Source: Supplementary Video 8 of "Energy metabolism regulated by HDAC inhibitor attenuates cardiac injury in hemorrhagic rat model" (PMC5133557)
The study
The authors study energy metabolism in the heart after severe blood loss, using rats and hypoxic H9c2 cells, a line derived from rat heart. They test what valproic acid (VPA), a histone deacetylase inhibitor, does in these models, and whether MCL-1, an anti-apoptosis protein residing in mitochondria, is involved.

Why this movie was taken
It is one of a set of live-cell movies comparing control cells with cells whose MCL-1 level or mitochondrial import was changed, each with and without VPA. Here H9c2 cells were transfected with siRNA against MCL-1, subjected to hypoxic injury (the methods describe 2 mmol/L CoCl2 as the hypoxia model) and treated with VPA. Green is the mitochondrial signal; the dye is not named in the text available. Single panel, DeltaVision microscope, 55 frames. The printed clock runs from 0 to about 9 h, so frames are about 10 min apart; how clock zero relates to the start of hypoxia or VPA is not stated. Scale bar 25 µm.

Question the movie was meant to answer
In MCL-1-silenced cells given VPA under hypoxic injury, what happens over time to the mitochondria and the cells, if anything?

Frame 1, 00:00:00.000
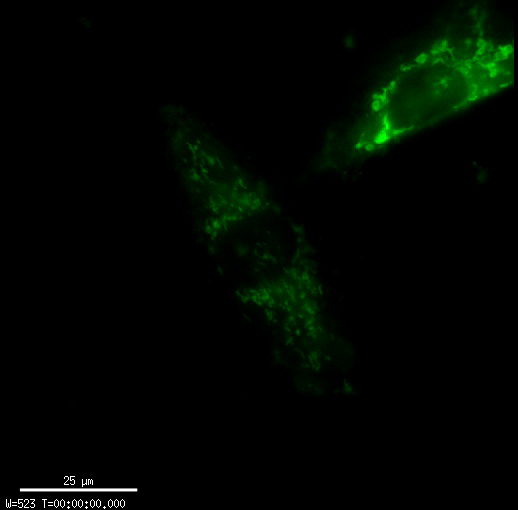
These are H9c2 cells, rat heart-derived myoblasts whose mitochondria normally form a network that fuses, divides and travels along microtubules while making ATP. MCL-1 serves that system in two places: in other cells, its outer-membrane form restrains BAX and BAK, which would otherwise release cytochrome c, while a form imported into the matrix supports inner-membrane architecture, ATP synthase assembly and resistance to permeability transition (PMC7200794). CoCl2 mimics hypoxia chemically by stabilising HIF-1α, and it also raises oxidative stress. VPA, by inhibiting histone deacetylases, shifts gene expression. Silencing MCL-1 asks whether any protection by VPA needs this protein.

The two cells already differ. The spindle-shaped cell, about 70 µm long, keeps its mitochondria as short rods and dots on both sides of its nucleus, so its network is largely fragmented but still spread through the cytoplasm. Its neighbour has gathered mitochondria around the nucleus, some as thick, clumped strands and others as round or ring-like bodies 1–2 µm across, which suggests swelling or curling into loops, both common under stress. Its stronger signal and cytoplasmic haze could reflect dye loading, cell thickness or dye leaking from depolarised mitochondria. Both cells remain elongated, without blebs. Cells given non-targeting siRNA in the same series also start with short rods and dots, so fragmentation alone does not report MCL-1 loss. The large round bodies are not obvious in those few cells, but this is one cell.

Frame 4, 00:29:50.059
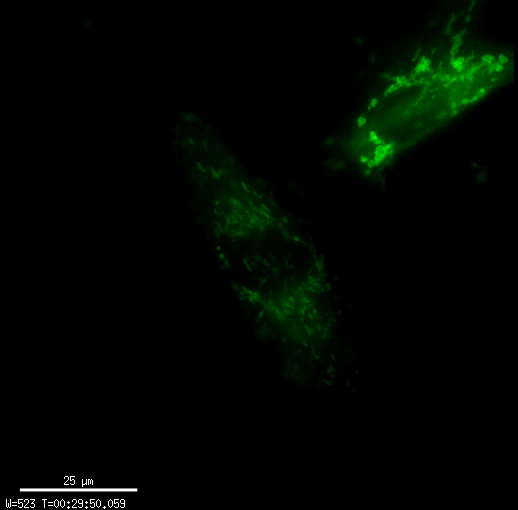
Both cells are still alive and rearranging their mitochondria, with neither recovering a continuous network nor collapsing. In the brighter cell, the nucleus and its surrounding mitochondria shift together by about 3–4 µm toward the cell's tapered end while nearby debris stays put, so this is cell movement, probably driven by the cytoskeleton. The thick clump at that end of the nucleus now resolves into packed ring-like bodies. Rings persist from frame to frame, which argues against brief bending and fits swollen or looped mitochondria, though a dye signal cannot separate the two. Thin filaments remain over the nucleus and in the cell's side arm, so the damage is uneven within one cytoplasm.

The spindle cell keeps separate short rods, redistributed around the nucleus, and its upper tip draws back slightly. Its signal is somewhat weaker, which could mean lower membrane potential, bleaching or a focus shift. Neither cell blebs or rounds up, so I see no sign of apoptosis yet.

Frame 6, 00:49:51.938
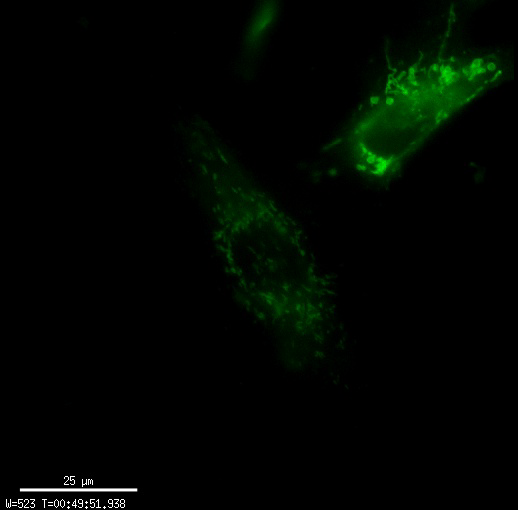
The brighter cell keeps moving its body in the same direction, carrying the nucleus and the mitochondria packed against it another 2–3 µm, while its opposite end draws in. This steady displacement probably needs working actomyosin and some ATP, so the cell is stressed but not failing. Its mitochondria remain split into two forms. Discrete rings about 1.5–2 µm across now stand beside the nucleus and at the withdrawing end, while tubules roughly 10 µm long run into the side arm, probably along microtubules. Complete fragmentation has therefore not happened, and the swelling or looping stays local. The fine filaments over the nucleus are no longer resolved, but focus varies between frames, so I would not call them lost.

Within the last ten minutes a thick process, lifted out of the focal plane, has entered the space between the two cells' far ends. It probably belongs to a third cell or to an arm of the brighter one.

The spindle cell shortens from about 64 to 58 µm, drawing in both tips, while its short rods and dots now outline its nucleus more fully without visibly joining into a network. Neither cell blebs or rounds up, so MCL-1 silencing has produced no visible death so far.

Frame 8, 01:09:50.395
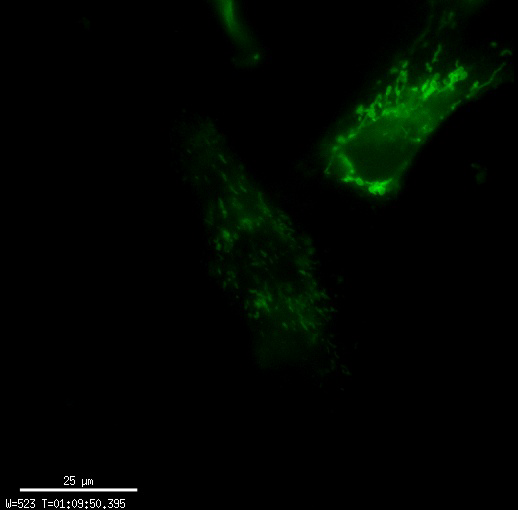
The brighter cell keeps crawling and remodels its mitochondria as it goes, so an hour on it still has working motility and organelle dynamics. Its nucleus and the perinuclear clump advance about 4–5 µm toward its leading end, slightly more than in the previous interval. The two round bodies beside the nucleus last until about 1 h, then are no longer distinct; beaded chains and short strands occupy that flank, and a tubule of about 10 µm lies along the opposite edge near the rear. This weakens my swelling reading for some of the rings. They may have been loops that opened or fused back into strands, though rotation or focus could also hide them. A compact clump persists at the leading end of the nucleus, so recovery is at most partial.

The spindle cell's mitochondria stay as separate short rods, more of them now lying along the cell's long axis, and its upper tip has stopped retracting. Its signal remains weak without collapsing. Neither cell shows signs of death.

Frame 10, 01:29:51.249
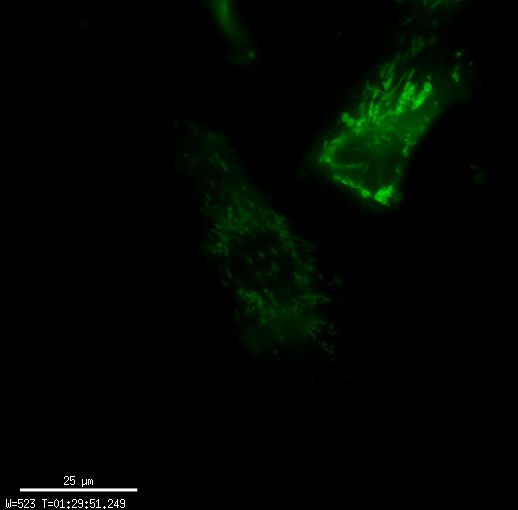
The brighter cell is now withdrawing its rear faster than its front advances, so its body shortens as it crawls. The leading clump moves about 2–3 µm, while mitochondria behind the nucleus come 6–7 µm closer to it. The side arm loses its long tubule and keeps only a few pieces, which are now nearer the body. Actomyosin contraction at the rear is the likely driver, carrying mitochondria with it, although motor transport along microtubules could contribute.

Behind the nucleus, beaded chains give way to longer, roughly parallel strands, and a filament of about 8 µm now crosses the nuclear area. Fusion or stretching could produce this, as could a change of focus. Two round bodies are again distinct on the nuclear flank, where one sat at the end of a strand ten minutes earlier, so rounding looks local and recurrent rather than resolved.

The spindle cell's mitochondria remain short and dim, with separate dots over the nucleus, and its ends draw in slightly. Neither cell blebs or rounds up.

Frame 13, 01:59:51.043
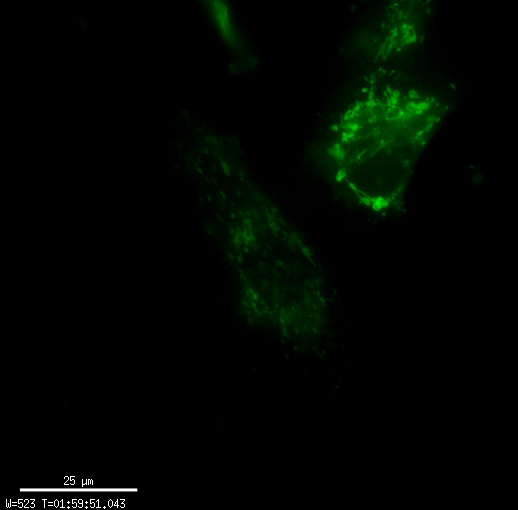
The brighter cell loses the longer strands it had formed behind its nucleus, so that apparent gain in connectivity was short-lived. Within about 10–20 minutes the parallel strands give way to clustered rings and rounded bodies 1–2 µm across, with only short strands between them. DRP1-driven division, swelling or looping could each produce this, perhaps promoted by oxidative stress from CoCl2. The shift is not uniform: by 2 h a thin filament runs along the leading side of the nucleus, where a beaded row lay before, and fine tubules cross the cell body. Fusion or stretching remains possible there, so the mitochondria seem to shift between shapes rather than deteriorate steadily.

The nucleus moves about 3–5 µm forward while the leading clump advances only about 2 µm, crowding the front. At the rear, a mitochondrial cluster travels in along the same arm that has carried strands since the start. It could be this cell's own tail contents being pulled in, or a neighbour overlapping it; the dye cannot tell which. The out-of-focus process nearby has not moved.

The spindle cell stays dim and fragmented. Neither cell blebs or detaches.

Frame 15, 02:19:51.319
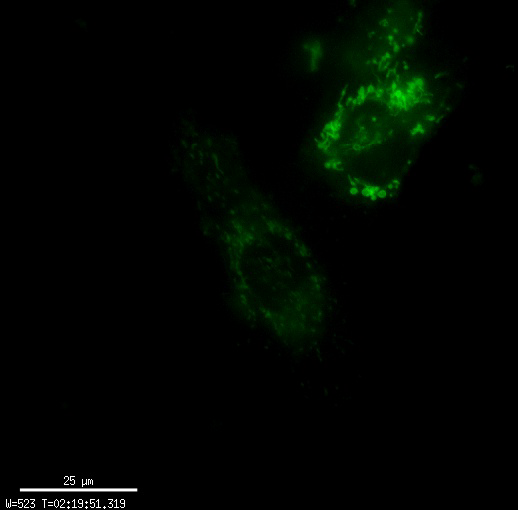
The brighter cell has stopped advancing and pulls its contents back from the front: the leading clump retreats about 3 µm while debris nearby stays put, and the side facing the spindle cell bulges outward by about 3 µm. A faint, organelle-poor margin stays where it was, about 12 µm ahead of the main mitochondria, so contraction of the body explains this better than lost front adhesion. The persistent forward crawl I described has at least paused.

Its mitochondria fragment further at the front. The thin filament along the leading side of the nucleus becomes beaded within ten minutes, then leaves gaps, and the clump separates into round bodies nearly 2 µm across, several with dimmer centres. Division followed by swelling or looping fits this sequence better than focus alone. Behind the nucleus, mitochondria gather into a dense cluster, leaving a sparse central area with a few dots and one small ring. In the rear arm, whether its own or a neighbour's, strands give way to short chains, then mostly dots.

The out-of-focus process lets go of its old position and, as a shorter piece with a sharp bent tip, moves some 12 µm toward the brighter cell. The spindle cell's short rods ring its nucleus more clearly but stay dim. No followed cell visibly blebs or detaches.

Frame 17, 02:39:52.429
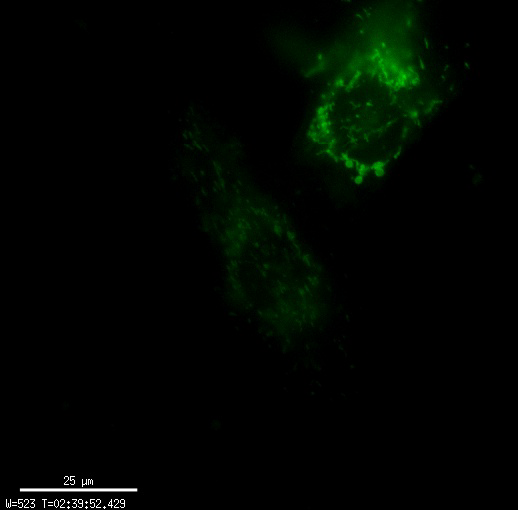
The brighter cell's organelle-filled body has now reversed rather than merely paused. Its leading clump retreats another 4–5 µm in two similar steps, and the mitochondria behind the nucleus move about 3–4 µm the same way, so the body is carried backward while also becoming slightly rounder. The faint front margin shifts by only about 1 µm, so actomyosin is probably pulling the contents back from a thin front that still holds. Coordinated displacement without small surface blebs does not point to apoptosis.

Its mitochondria now border the nucleus more continuously, as short strands occupy the earlier gap at the front flank. That tempers my reading of progressive front fragmentation, though compaction could close the gap without fusion. Round bodies 1.5–2 µm across persist there, some touching strands, and short rods and a thin filament cross the nuclear area.

The bent tip of the out-of-focus process reaches this cell's rear flank, and a broad blurred lobe now projects from that contact. It could be a neighbour's process docking or a lifted fold of this cell. Diffuse signal also rises at the rear, where fewer mitochondria are resolved; thickening or overlap out of focus is likely, dye release possible. The spindle cell stays dim and fragmented, essentially unchanged.

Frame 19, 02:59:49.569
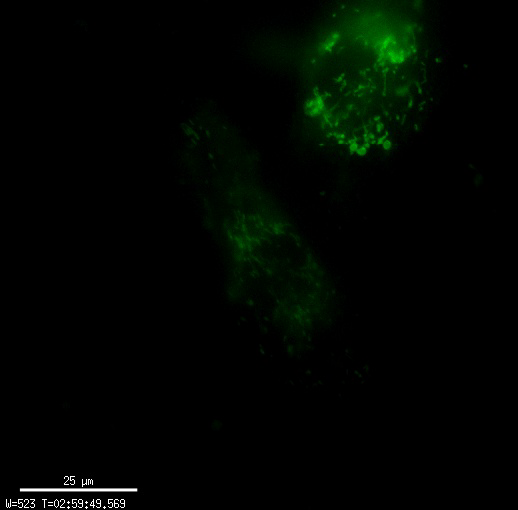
The brighter cell continues its retreat and rounds up further, drawing its mitochondria into a more compact body; its outline goes from about 43 by 35 to 38 by 36 µm. The round bodies at its former front move back about 3 µm every ten minutes, 4–6 µm in all, and the rear cluster shifts a similar distance the same way. Mitochondria on the outer flank are pulled in too. Faint patches of the thin front margin remain ahead of them, so contraction over a partly attached front explains this best, but early death or even preparation for division could also round a cell. The broad blurred lobe on its rear flank persists throughout; it is steady rather than bubbling, which does not resemble apoptotic blebbing, and no condensed nucleus is visible.

The mitochondrial border around the nucleus breaks up, and short pieces now scatter over the nuclear area, perhaps because the cell is thickening. Three round bodies stay grouped throughout and now show dim centres, which makes them more stable than the earlier rings and favours swelling or closed loops over brief bending. A straight filament of about 5 µm survives nearby, so fragmentation remains incomplete.

The spindle cell gathers dim, short strands at one end of its nucleus, leaving few resolved mitochondria toward its upper tip; transport or a focus shift could produce this.

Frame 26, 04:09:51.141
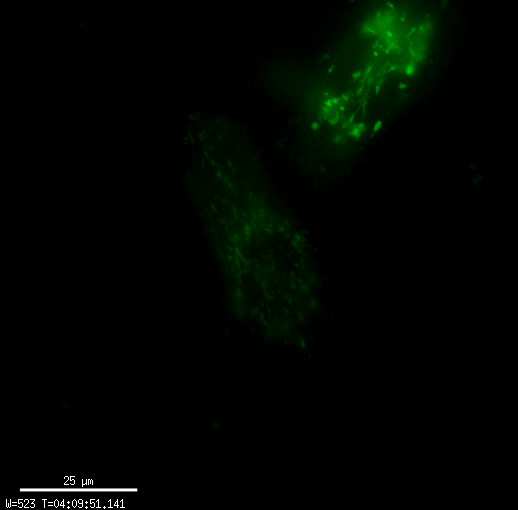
The brighter cell reverses its rounding and elongates again, from about 38 to 47 µm, which argues against the death or division I had kept open. Its mitochondria-filled body narrows as the outer flank draws in. The thin, mitochondria-poor margin at its former front refills into a broad sheet by about 3 h 20 min and persists, reaching 6–9 µm beyond the mitochondria. This is probably renewed spreading under continued actomyosin tension; its persistence makes a brief bleb less likely. The out-of-focus lobe on its other flank also persists, fading and returning with focus.

The mitochondria realign with the cell. Large round bodies last to about 3 h 40 min, then give way within ten minutes to a beaded row along one flank, although a few rounded ones are still present at the end. By then, strands of roughly 10 µm run lengthwise beside compact clumps. Microtubule-guided transport, stretching and some fusion could contribute, so swelling appears reversible or at least not terminal, though focus may hide some bodies.

The spindle cell regains resolved rods toward its upper tip within ten minutes, so the earlier depletion was transient. Its opposite end retracts slightly, and its mitochondria stay short and dim. Its total signal, after falling by more than a third in the first three hours, has stopped declining, which does not suggest progressive depolarisation.

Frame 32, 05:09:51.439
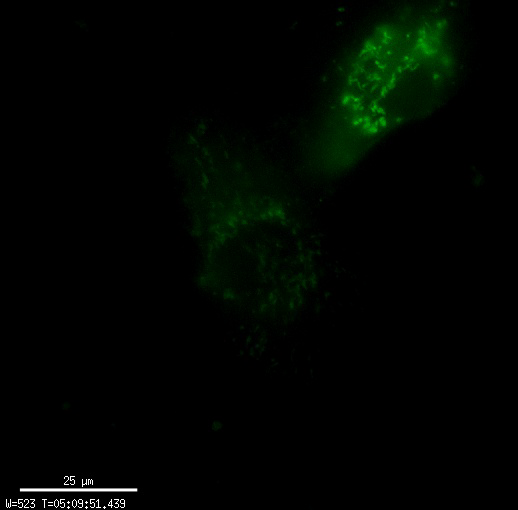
The brighter cell polarises again, pushing a broad, mitochondria-poor lobe toward the spindle cell while its organelles stay behind. Its thin front margin and the blurred projection that had stood on its flank for about two hours merge into one lobe about 10–13 µm long from around 4 h 40 min. Actin-driven spreading is the likely cause, and the lobe's persistence still argues against an apoptotic bleb. Its diffuse signal could be out-of-focus cytoplasm or released dye.

From about 4 h 50 min a clear oval, probably the nucleus, lies on the outer flank, with mitochondria crowded along its other side. Strands still run beside it then, but by 5 h 10 min most mitochondria are short, curled or beaded pieces. The lengthwise realignment I described was therefore temporary; renewed division or curling could explain its loss, though focus blurs the frame between.

The spindle cell widens above its nucleus, from about 17 to 25 µm, with short rods gathering along one side of the nucleus and dots extending into its thin margins. Its footprint does not grow, so it is changing shape rather than spreading, and its mitochondria stay dim and fragmented. Neither cell shows clear death.

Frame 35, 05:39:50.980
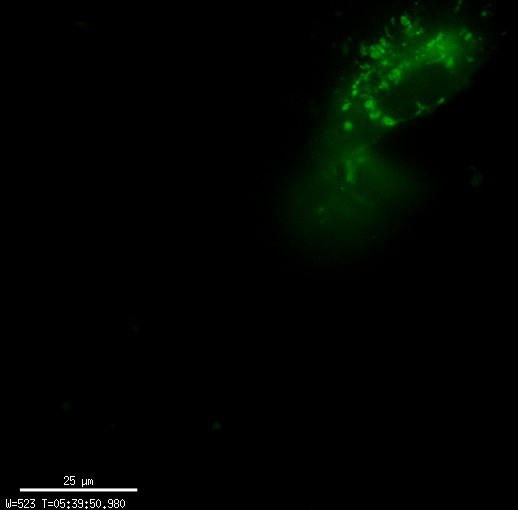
The spindle cell abruptly loses its hold on the substrate. At 5 h 30 min it still lay spread, with dim short rods around its nucleus; ten minutes later its footprint is empty while nearby debris stays in place. A broad, out-of-focus mass now sits about 17 µm away, against the brighter cell's lobe. Total signal from the two cells changes by less than 1%, so the dye has moved rather than vanished. The spindle cell has therefore very probably contracted and lifted out of the focal plane toward its neighbour, instead of being lost while the lobe enlarged. Release of its far adhesions under actomyosin tension would do this within minutes. Dying cells commonly detach, but no blebs or nuclear fragments are resolved and no dye has escaped, so death is only suspected, and neither MCL-1 loss nor CoCl2 can be singled out.

The brighter cell stays attached. Its lobe narrows until 5 h 30 min, while its curled mitochondria give way to loops, then mostly beads and round bodies up to 2 µm across around a clear nucleus, consistent with renewed division and swelling.

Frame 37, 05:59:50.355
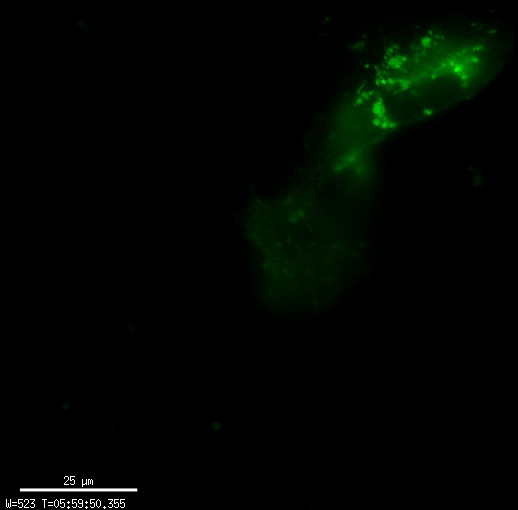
The spindle cell appears to reattach and spread again, so my suspicion that its detachment meant death now looks weak. The out-of-focus mass first becomes a rounded body that moves about 7 µm away from the brighter cell, and about 11 µm by 6 h, when it has flattened into a jagged-edged sheet roughly 25 µm across with its margin in focus. New adhesions and actin-driven spreading probably produce this, which would require some remaining ATP. The separation also fits a distinct cell rather than an enlarged lobe, though the two still appear to touch near the lobe's tip. Only faint dots and one small cluster stand out from its diffuse signal. Total signal has not fallen since detachment, so bleaching or leakage from the cell does not explain this; dye redistributed from depolarised mitochondria, or mitochondria still above the focal plane, could.

The brighter cell narrows, drawing its outer mitochondria about 5 µm inward and packing round bodies into a tight clump at the nuclear pole facing its lobe. Short strands survive beside them, so fragmentation persists without visible collapse. The lobe remains, now with a bright streak at its tip, perhaps a fold or cell contact under tension.

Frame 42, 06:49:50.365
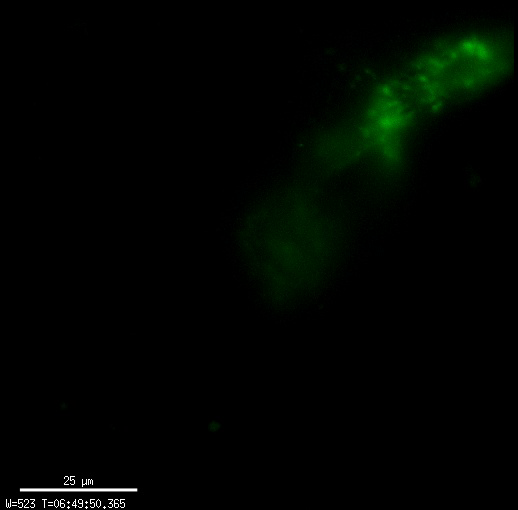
The spindle cell's respreading stalls. Its sheet narrows from about 25 to 22 µm by 6 h 50 min, and a rounded margin with a thin rim, first clear at 6 h 20 min, replaces the broad, jagged one. Adhesion is probably too weak to resist contraction. The sharpest view, at 6 h 40 min, still shows only faint dots inside, so poor focus alone does not explain its sparse mitochondria. The cell's summed signal in that frame matches the value at 6 h, so bleaching does not explain it either; depolarisation that spreads the dye through the cytoplasm, or mitochondria lying higher in a thicker cell, remains possible. No blebs or nuclear fragments are visible.

The brighter cell draws in its lobe. The streak at the lobe's tip thickens, forks and moves about 6–8 µm toward a nearly stationary mitochondrial clump, consistent with actomyosin pulling on a fold or contact. Round bodies in the clump show dim centres at 6 h 20 min, then pack more tightly, while a thin filament nearby persists at 6 h 40 min. Mitochondria therefore remain mixed but mostly fragmented. The final haze recurs with defocus, so I do not read it as dye release.

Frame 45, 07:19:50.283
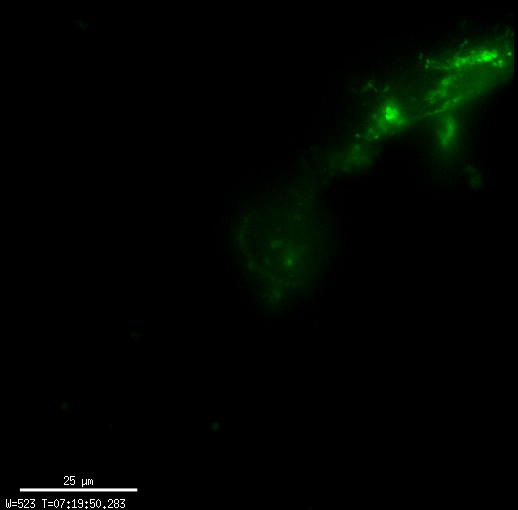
The brighter cell stays attached but redistributes its mitochondria, concentrating them at two sites. At 7 h the clump resolves into parallel rods a few micrometres long, aligned with the cell's axis, and thin filaments span the region toward the nucleus. So that clump is not simply packed swollen bodies, and local tension or microtubules probably align it. By 7 h 20 min the rods have condensed into a tight cluster with dots trailing toward the spindle cell. The region behind is largely cleared except for a beaded filament along the cell edge, and other mitochondria line both sides of the probable nucleus. Transport, division and stretching could all contribute.

The curved streak slides about 12 µm along the cell's flank, leaving the lobe while the link to the spindle cell persists. This weakens my cell-contact reading; a retracting fold or a carried fragment fits better.

The spindle cell barely changes, keeping its thin rim and a few internal dots. No nuclear fragmentation is visible.

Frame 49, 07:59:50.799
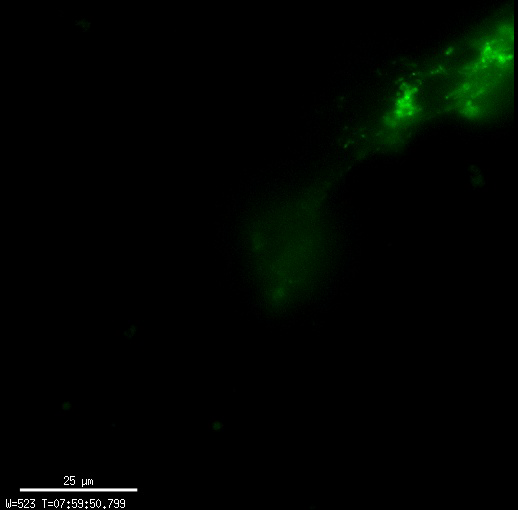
The brighter cell draws its extension back toward its body while staying tethered to the spindle cell. The faint swelling on the link between them moves about 9 µm toward the brighter cell, leaving a thinner, more tapered bridge, and the mitochondrial cluster shifts about 4 µm the same way. Actomyosin tension probably drives this. The curved streak moves about 6–7 µm and by 8 h merges with the cell's flank, which favours a retracting fold over a carried fragment, though overlap could look the same.

The tight cluster loosens by 7 h 40 min into a beaded band across the cell, then becomes a clump of round bodies, so its earlier rods did not last. Closer to the nucleus, short rows give way to fine, roughly parallel strands by 8 h; stretching or fusion could produce them.

The spindle cell holds its outline, but its rim and central dots, still visible at 7 h 40 min, fade by 8 h. Cell thickening, focus or depolarisation could explain this. Neither cell visibly fragments.

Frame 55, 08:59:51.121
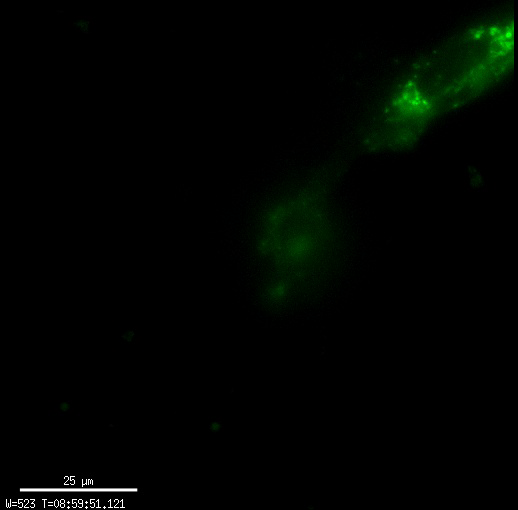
The brighter cell ends the movie attached, slimmer within view and still reshaping its mitochondria, with no sustained network recovery; its far end lies outside the field. The bulge on its flank flattens by 8 h 20 min, consistent with the folded margin being pulled into the body by actomyosin. The fine strands there give way to short rods and beads along a straighter edge, so that gain in connectivity was also brief. The clump of round bodies, almost stationary, becomes a branched, beaded chain, then a compact triangle of small dots. Division and microtubule-based clustering probably contribute. Mitochondria trailing toward the spindle cell withdraw by about 4–5 µm; one bright dot sits at the start of the bridge at 8 h 40 min but not at 9 h, and the bridge stays faint but intact.

The spindle cell narrows slightly, to about 19 µm, yet again shows patches along its margin and at its centre. Its summed signal is about what it was at 6 h, so the fading at 8 h was not lasting loss; the dye stays in the cell, partly compartmentalised.

Across 9 h, these MCL-1-silenced cells given VPA retain mostly fragmented mitochondria and, in one, unstable adhesion, but show no clear death. In the companion movies, non-targeting cells also have short mitochondria but stay spread, whereas one MCL-1-silenced cell without VPA contracts suddenly near 6 h. That points to adhesion or contraction rather than fragmentation as the difference, from one field per condition.

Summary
Mitochondrial shape in H9c2 cells reflects a balance of fusion, division and transport. In other cells, matrix MCL-1 supports inner-membrane structure and ATP synthase (PMC7200794), while excess MCL-1 promotes fission (PMC9102819), so silencing it need not shift shape one way. Here, MCL-1-silenced cells under hypoxic injury with VPA keep remodelling mitochondria that are mostly fragmented from the start.

The brighter cell crawls until about 2 h, then draws its organelles back from a thin front margin and rounds by 3 h, elongates by 4 h 10 min and extends a lobe by 5 h 10 min. Its mitochondria alternate between strands (1 h 30 min, 4 h 10 min, 8 h) and rings, beads or round bodies. No gain in connectivity lasts, and it ends with clustered dots and short pieces.

The spindle cell shortens from 70 to about 55 µm in 2 h and holds dim, short rods until 5 h 30 min. By 5 h 40 min it has detached from its footprint and contracted against its neighbour, with total signal conserved. It respreads by 6 h, then narrows, ending compact, with diffuse signal and a few blurred patches. Actomyosin tension outweighing weak adhesion probably explains this. No apoptotic blebbing or nuclear fragmentation is visible.

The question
In these cells, mitochondria stay mostly fragmented for 9 h despite VPA, with recurrent round bodies and no sustained network recovery. One cell loses adhesion and most of its resolved mitochondria, while the other stays attached and motile; neither clearly dies. The frames at 0, 1 h 30 min and 3 h show early fragmentation and its variability; those at 6 h and 9 h show the divergent outcomes.

The matched movies sharpen this. Non-targeting cells, with or without VPA, also carry mostly short rods and dots throughout, so fragmentation here cannot be credited to MCL-1 loss. Those cells stay spread for 9 h. In both MCL-1-silenced fields one cell contracts abruptly within ten minutes, near 5 h 40 min with VPA and near 6 h 10 min without it. The result is compatible with VPA failing to stabilise cells without MCL-1, but each condition is one field of a few cells, focus varies, the dye is unnamed and knockdown is not shown, so it is not established.

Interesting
First, the brighter cell's strands and round bodies interconvert within 10–20 minutes. Fusion may still work but be outpaced by division, or swelling and looping may be reversible. The large round bodies were not obvious in the few control cells; loss of matrix MCL-1, which resists permeability transition in neurons (PMC7200794), could favour swelling, but this is a guess from one cell. Photoactivatable matrix GFP, faster z-stacks and DRP1 inhibition could test this.

Second, the spindle cell detaches within ten minutes, then respreads, with few resolved mitochondria although its dye remains. Bleaching does not explain that; its mitochondria may be depolarised, with dye spread through the cytoplasm, or out of focus, and it may rely on glycolytic ATP. My confidence is high for detachment, moderate for respreading and low for the energy source. Combining TMRM, a potential-independent mitochondrial marker, an ATP sensor and glycolysis inhibition would help.

Third, a bridge links the two cells from about 6 h to the end, while the brighter cell's mitochondria first trail toward it and later withdraw. It could be a tension-bearing tether or a tunnelling nanotube; I see no transfer, only one dot at its start at 8 h 40 min. Confidence in contact is moderate, in continuity low. Differently labelled cells with membrane and actin markers could distinguish these.

